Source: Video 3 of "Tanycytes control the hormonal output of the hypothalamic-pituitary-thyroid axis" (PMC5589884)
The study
The authors image acute mouse brain slices through the hypothalamus and test how tanycytes, specialised glial cells lining the third ventricle, respond to thyrotropin-releasing hormone (TRH) signalling, using drugs and knockout mice.

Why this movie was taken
It is the washout part of a drug test. A C57Bl/6 mouse received a viral vector for the calcium sensor GCaMP6s in the lateral ventricle two weeks earlier. The slice had been given taltirelin (a TRH receptor agonist), then taltirelin together with midazolam (a TRH receptor antagonist, 500 µM). Here midazolam has been washed out for 20 min (printed label) and taltirelin (33 µM) is applied again in the bath; the methods describe a 15 s application starting 1 min into recording. Single panel, fluorescence microscopy, shown as a heat map of GCaMP6s intensity (dark blue low, towards green and brighter colours higher; brighter means more calcium). Stated real time is 5 min at 1 picture per second, but the file has 75 frames, so the frame interval is uncertain. No clock or scale bar is visible in the frames supplied; structures are not labelled.

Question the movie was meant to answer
Does calcium signal change when the agonist is applied after antagonist washout, and if so where and when?

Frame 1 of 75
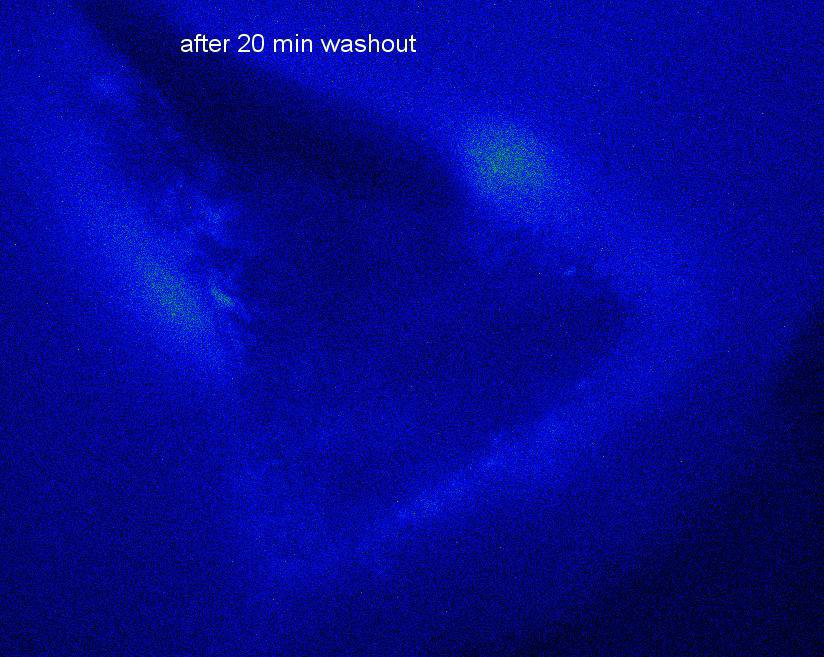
Tanycytes line the floor and lower walls of the third ventricle, the dark cavity here. Their cell bodies touch the cerebrospinal fluid and, in the floor, their long processes run through the median eminence to end-feet near portal capillaries. Hypothalamic neurons release TRH there, which travels to the pituitary and drives thyrotropin secretion. From other work, tanycytes carry a TRH-degrading enzyme and their end-feet can limit hormone access to the blood, so they could gate this axis. TRH receptors typically couple through Gq and phospholipase C to IP3, which releases calcium from the endoplasmic reticulum. Taltirelin should engage that pathway; the test is whether cells blocked by midazolam respond again once it is washed out.

The slice appears to be at rest, as expected before the agonist arrives. GCaMP6s is dim along the band bordering the cavity, probably the ventricular floor with the median eminence beneath it, and no cell stands out sharply. Two diffuse patches on the opposing ventricular walls are brighter. They could hold more sensor, since the vector entered from the ventricle, or have higher resting calcium; a single-wavelength sensor in one frame cannot separate these. This frame therefore sets the baseline, and only a later rise would indicate recovered signalling.

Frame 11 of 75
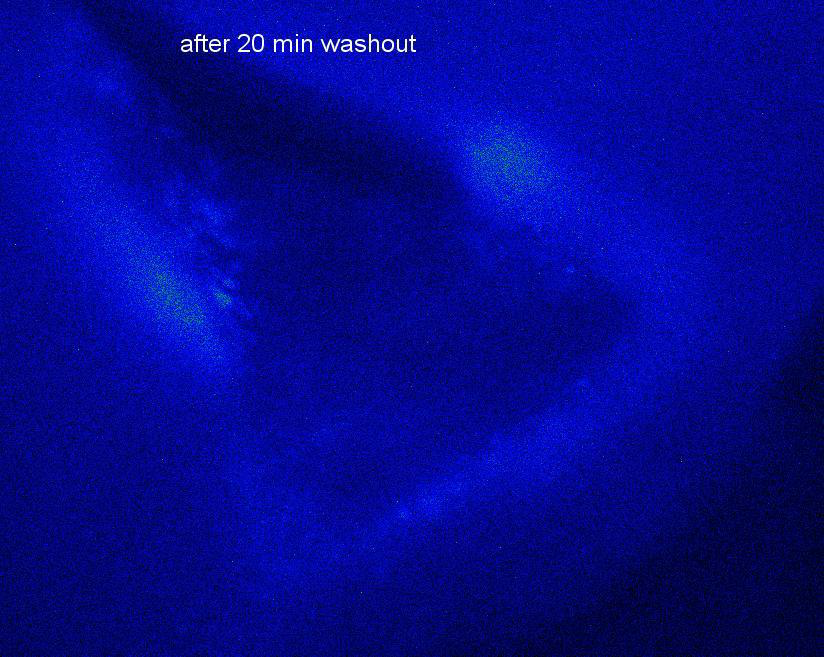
The tanycyte layer remains at rest, and nothing yet resembles a receptor-driven response. GCaMP6s stays dim and level along the ventricular floor and in the patch behind the frayed wall. The opposite wall patch starts somewhat brighter and fades modestly over these frames, which could be slow recovery from an earlier calcium rise or the sensor settling under illumination, but is not a building response. If the file spans the stated 5 min evenly, this is still before the agonist is due.

One very small structure on the frayed surface of the ventricular wall did brighten abruptly around frame 4, then faded in place and was almost gone by frame 8, while its neighbours stayed quiet. A fast rise and slower decay would suit a spontaneous calcium transient in a single cell or a fragment of one, perhaps damaged by slicing. Its identity is unclear, and drifting fluorescent material that briefly lodged there is also possible. Because it was isolated and did not spread, it is best treated as background activity, against which a coordinated response across many tanycytes should stand out.

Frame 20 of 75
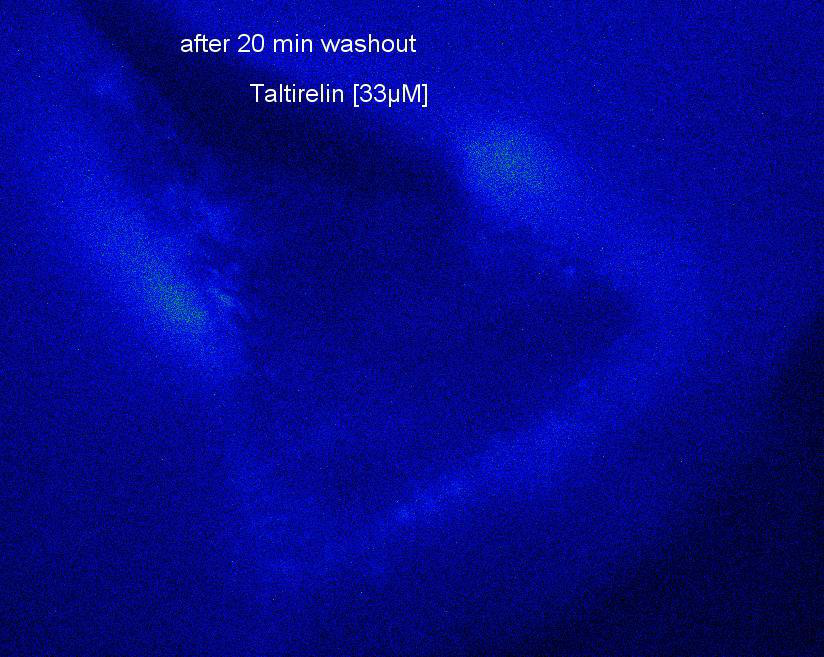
The tanycytes have not visibly responded yet, although the taltirelin label is now on. GCaMP6s along the ventricular floor stays at its resting level. The patch on the frayed wall looks slightly brighter around frame 19 but is back to its earlier level by frame 20, so this is flicker and not the start of a calcium rise.

The label first shows at frame 16. That fits a start at 1 min if each frame represents about 4 s, which would put the current frame about 16 s after the start of the application. The label probably marks when the drug enters the bath. Taltirelin must still reach the slice, penetrate it and bind enough receptors for IP3 to release stored calcium, so silence here does not yet mean that midazolam's block persists.

Tiny spots at the frayed wall surface brighten singly and fade within a frame or two, some before the label, consistent with the earlier background activity or with drifting debris.

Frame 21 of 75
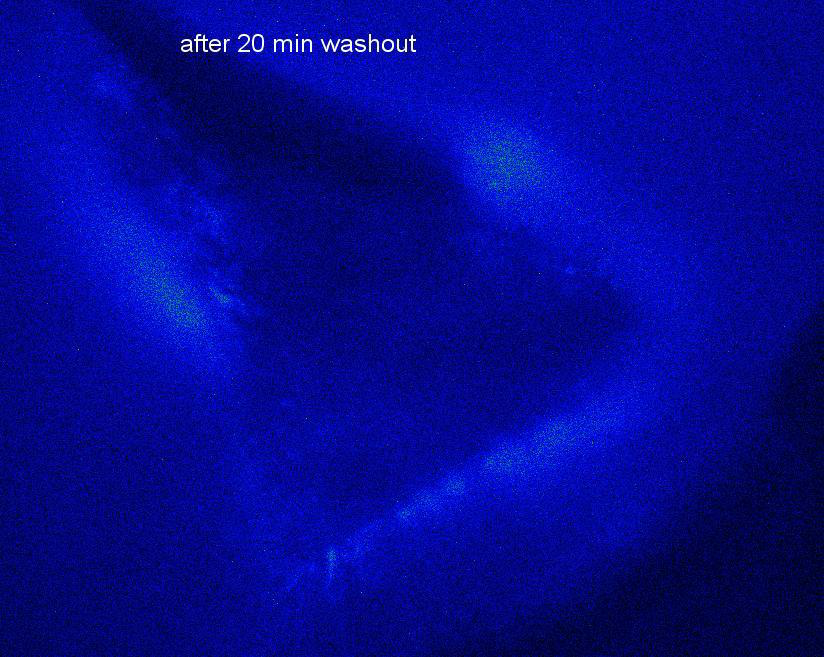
Tanycytes along the ventricular floor now appear to begin responding. Within one frame, GCaMP6s brightens along much of this layer. Near one end of the floor, a narrow cell-like profile appears with a thin extension pointing away from the ventricle, probably a tanycyte body and the start of its process. The two wall patches barely change and the frayed wall is no sharper than before, so the rise is regional and not a brighter or better-focused image overall. It must still persist to count.

The taltirelin label has just gone off after five frames, close to a 15 s application at roughly 4 s per frame, so calcium begins to rise about 20 s after the label came on. A delay of this length suits drug arrival followed by Gq signalling and IP3-driven calcium release. Many sites brighten together, suggesting that agonist reaches them almost simultaneously, although this interval could hide fast spread between coupled cells. If sustained, this would indicate that midazolam's block is at least partly reversible.

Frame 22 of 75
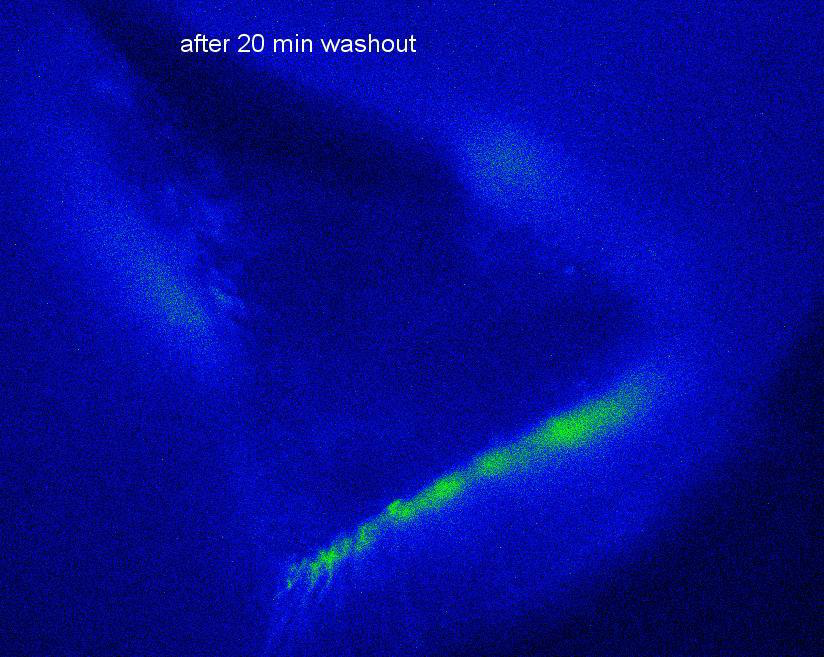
Tanycytes along the ventricular floor are now in a strong, collective calcium response. GCaMP6s rises steeply along almost the whole layer within one frame, far beyond earlier flicker, while the two wall patches do not rise. At one end of the floor, several slender cell bodies now stand out, with fine processes running away from the ventricle, as expected of tanycytes. Calcium has therefore probably risen in at least the first part of those processes, but end-feet cannot be resolved.

The faint start followed by a surge suits IP3 receptors, whose calcium release promotes further release, although GCaMP6s's steep calcium dependence exaggerates such a jump. Direct action of taltirelin on tanycyte receptors is likely, but signals from neighbouring cells could contribute. The quiet walls may have fewer receptors or less responsive sensor. Responsiveness after washout argues that midazolam's block is at least partly reversible and that the cells remain viable.

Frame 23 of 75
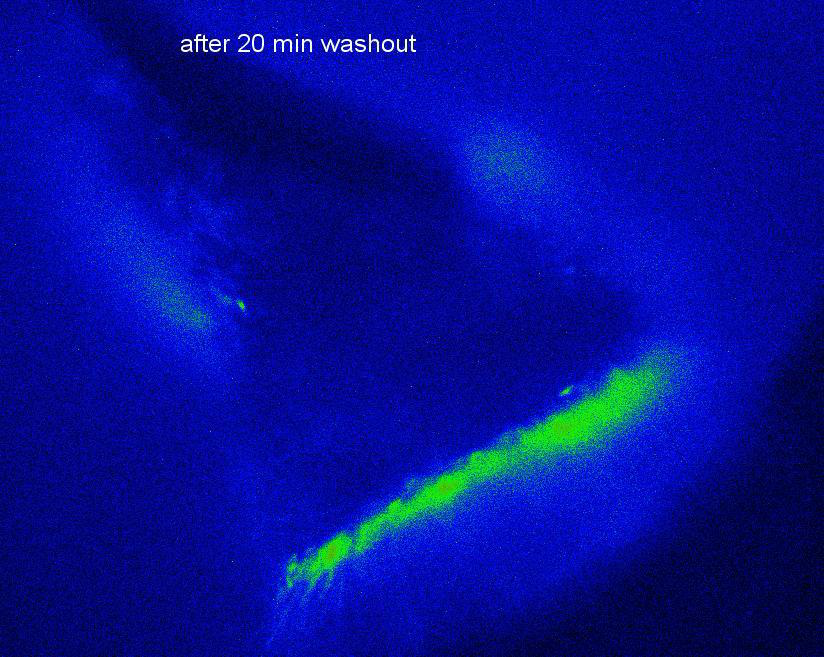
The floor tanycytes are still raising their calcium, and the response now includes cells that lagged one frame ago. GCaMP6s has filled the dimmer gaps between the first bright clusters and reached further toward the corner where the floor meets the side wall, making the active layer nearly continuous. The earliest clusters remain among the brightest sites, so they probably began sooner or respond more strongly, through more receptors, more sensor or earlier drug access.

The filling-in could reflect slower direct responses to taltirelin, or recruitment by neighbours. In other work, floor tanycytes are coupled to one another (PMC6275304) and tanycytes respond to ATP, but no clear travelling wave separates these options here. Tissue beneath the layer brightens with it, far more than the ventricle at the same distance on the other side, and fine strands stand out at the slender end. Calcium is therefore probably rising in the processes too, although tissue also scatters light from the bright cell bodies more than fluid does.

The wall patches still barely change. Single small spots at the frayed wall and just above the floor resemble the earlier isolated flickers or debris.

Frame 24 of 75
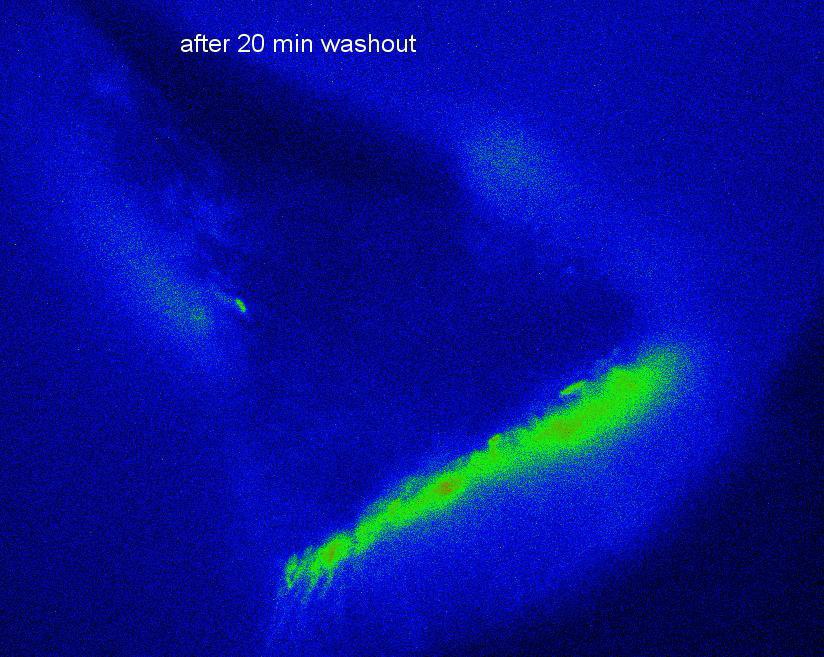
The floor tanycytes are still raising their calcium, but the response is now uneven. GCaMP6s gains most in the half of the floor nearer the side-wall corner, while the slender, separately visible cells at the opposite end have almost levelled off. The first responders may therefore be approaching a peak, with IP3-driven release balanced by pumping back into stores and out of the cell, while later cells catch up. Calcium is still climbing about 12 s after the label went off (at roughly 4 s per frame), which suits agonist lingering in the bath and tissue, or signalling that outlasts receptor binding.

Small profiles on the ventricular face of the layer have also lit up. One just above the floor, which I had likened to flicker or debris, has persisted and lengthened beside the responding cells, so it is more likely a protruding tanycyte or fragment of one. The frayed-wall spot persists too, so a few cells there may respond, although the broad wall patches remain unchanged.

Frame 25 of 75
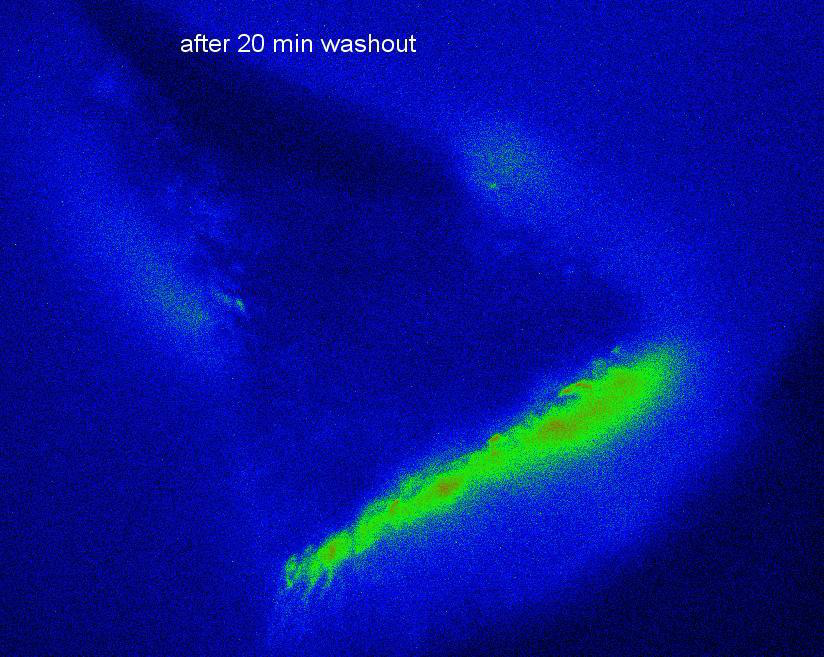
The floor tanycytes are still raising their calcium, but more slowly, as the response nears its peak. GCaMP6s gains again mainly in the half nearer the side-wall corner, where the brightest zones enlarge and begin to merge. The earliest clusters and the slender cells at the opposite end barely change, which strengthens the idea that they are on a plateau while later cells catch up. Release and clearance of calcium are probably close to balance there.

The protruding profile above the floor is now among the brightest sites, and small neighbours on the ventricular surface have also risen. This timing supports their being living, late-responding cells or fragments, perhaps with weaker drug access or slower signalling.

The frayed-wall spot has faded while the floor stays high, so its link to taltirelin, which I suggested earlier, looks weaker; it may be a brief, independent transient. The opposite wall patch has brightened modestly, with a tiny spot inside it, but only about as far as its level at the start of the recording; baseline fluctuation is as likely as a weak, late response.

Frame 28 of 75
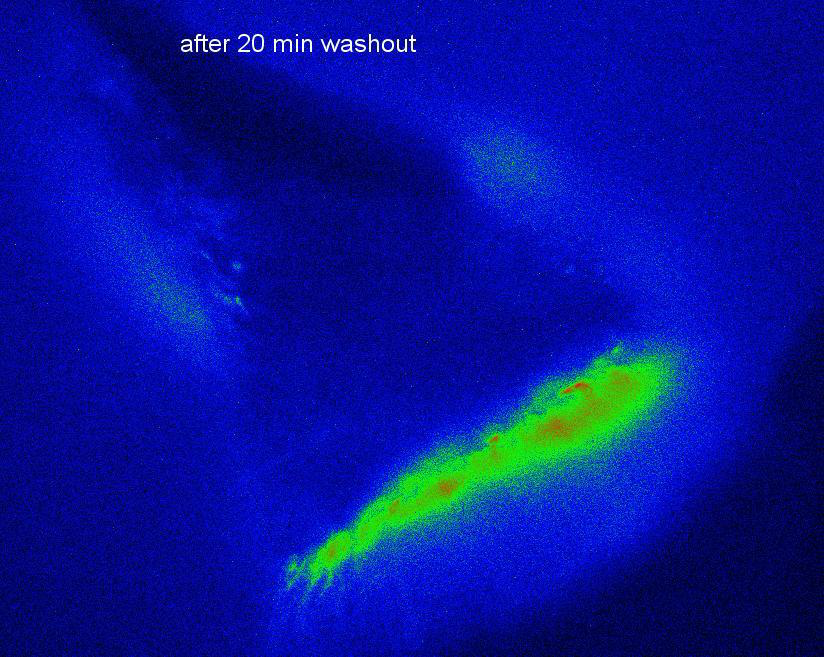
The floor tanycytes have reached a plateau, holding calcium high across almost the whole layer. GCaMP6s still gains a little up to about frame 27, mostly along the ventricular face of the middle floor and near the side-wall corner, and then barely changes; some of that broadening may be light scattered from bright cells. At the opposite end, the outermost slender cells have begun to dim, so these cells, among the first to stand out, may also be the first to recover.

About 28 s after the label went off (at roughly 4 s per frame), this outlasts GCaMP6s's own slow decay. Lingering taltirelin probably keeps IP3 production going, perhaps with calcium entry from outside sustaining it as stores empty. Sensor saturation could hide further change in the brightest cells.

The patch behind the frayed wall stays level. The opposite patch keeps its modest brightening, small beside the floor's response and within its own earlier range, although the tiny spot in it vanished within a frame. The frayed-wall spot dims and brightens again in place, favouring repeated local transients or slight movement over passing debris.

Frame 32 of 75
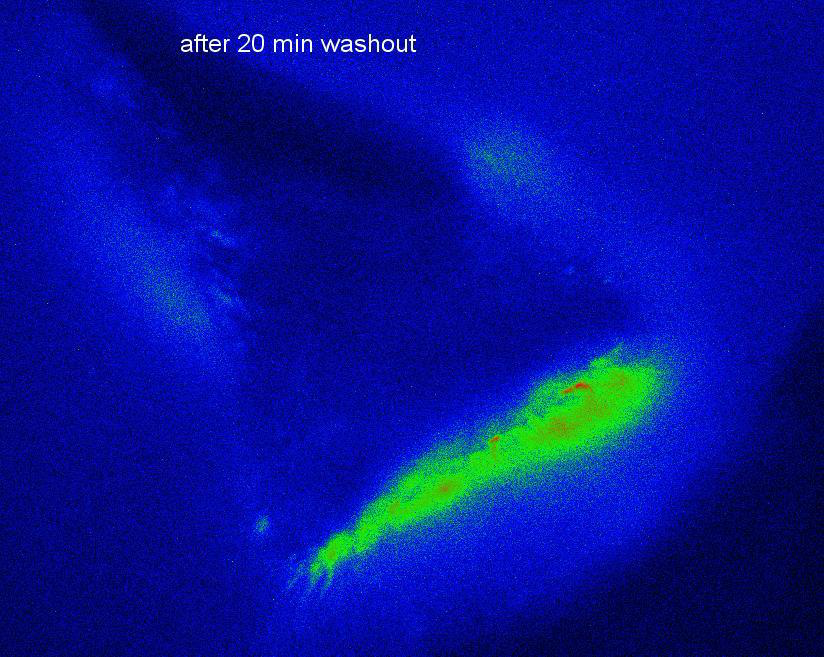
The floor tanycytes are beginning to recover, with calcium falling slowly and unevenly while most of the layer stays well above rest. GCaMP6s drops most in the outermost slender cells at the end away from the side-wall corner, and the neighbouring early cluster has also lost its peak. The broad bright zones nearer the corner fade only slightly, whereas the late-rising profiles on the ventricular face remain near their maximum. This supports the idea that cells responding early also recover early.

About 44 s after the label went off (at roughly 4 s per frame), taltirelin is probably washing out and IP3 production declining, so pumps returning calcium to stores and out of the cell gain the upper hand. Receptor desensitisation could contribute, and sensor saturation may hide the start of recovery in the brightest cells.

A small spot newly bright near the slender end must persist to count. Fragments at the frayed wall shift as they flicker, making movement likelier there than repeated calcium transients.

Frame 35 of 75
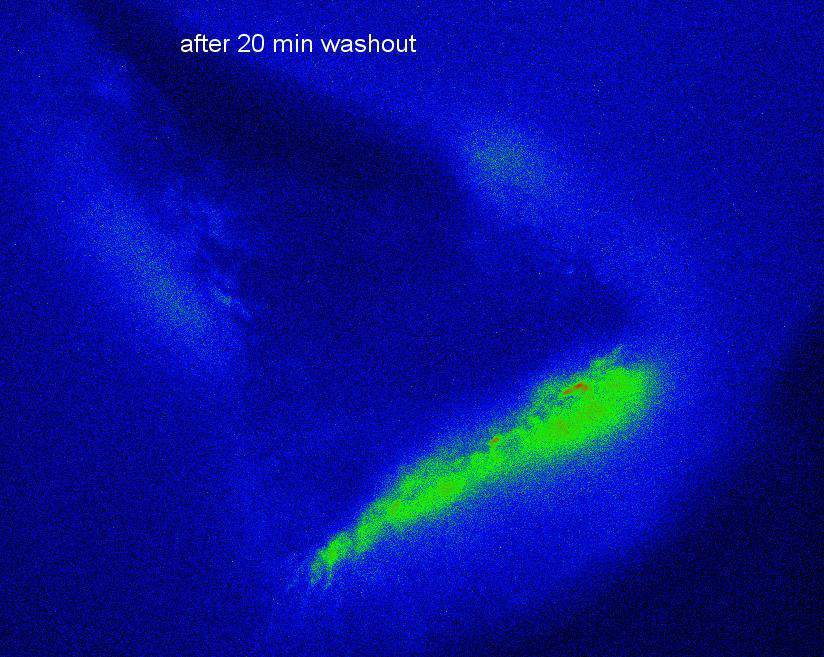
The floor tanycytes continue their recovery, which now extends to the broad zones near the side-wall corner that had barely faded before. GCaMP6s falls there and in the early cluster toward the slender end by small steps, with no sudden switch-off. The late-rising profiles on the ventricular face remain brightest, but the mid-floor one has shrunk, so they are probably starting to recover too.

The decline is far slower than the rise, which took only a few frames, and is too slow to be set by the sensor's own decay. Calcium clearance is probably working against residual IP3-driven release or calcium entry, as taltirelin leaves the tissue or receptors desensitise. Bleaching is a weaker explanation, because the wall patches dim little.

The spot near the slender end faded within about two frames, and a frayed-wall spot flashed for one; neither shares the floor's sustained response, so they are probably background activity or debris.

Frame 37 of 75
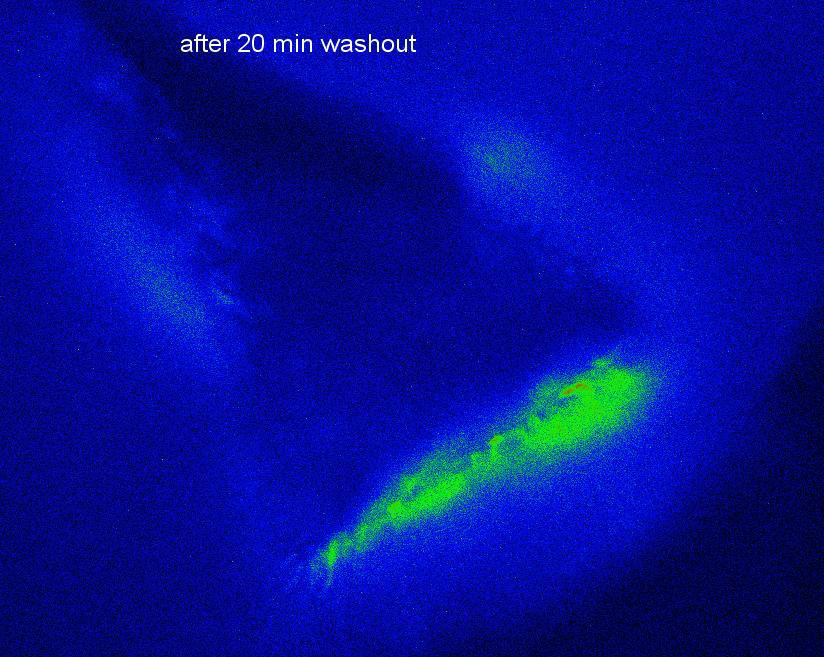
The floor tanycytes are clearing calcium along the whole layer, and its brightest zones now lose ground with the rest. GCaMP6s loses its remaining peaks in the early cluster by frame 36 and in the broad zone near the side-wall corner by frame 37. The late-rising mid-floor profile fades over the same frames, and the one nearer the corner, still the brightest site, is now shrinking too. This fits the earlier order, with late responders recovering last.

About 64 s after the label went off (at roughly 4 s per frame), most of the layer is still well above rest. Receptor drive is probably weakening gradually, through taltirelin washout or desensitisation, while pumps refill stores and export calcium. The glow in the tissue beneath the layer shrinks in step. Because it was so much stronger there than on the ventricular side, falling calcium in the processes probably contributes, along with less scattered light.

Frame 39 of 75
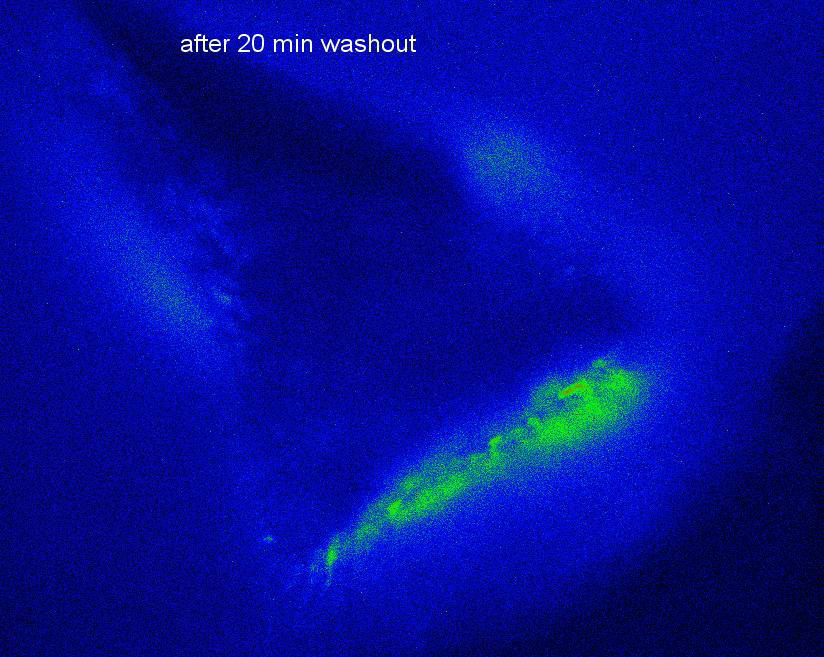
The floor tanycytes keep clearing calcium gradually, and the layer now looks patchier as the broad signal falls faster than the compact profiles within it. GCaMP6s drops most in the wide zone near the side-wall corner and in the middle of the early cluster. Dimmer gaps open around individual bodies, probably because calcium is falling in cells lying between or deeper than those in focus, with less scattered light as a result.

The brightest profile on the ventricular face dims only slightly and stands out more against its fading surroundings. Its brightness is evening out along its length, as the stretch that was brightest loses most, so it may hold two neighbouring cells or parts of one cell with different clearance. It may clear calcium more slowly, perhaps because it is damaged, or simply contain more sensor.

About 72 s after the label went off (at roughly 4 s per frame), most of the floor remains above rest, consistent with weakening residual receptor drive. A tiny spot beyond the slender end appears only in this frame, so it is not yet a response.

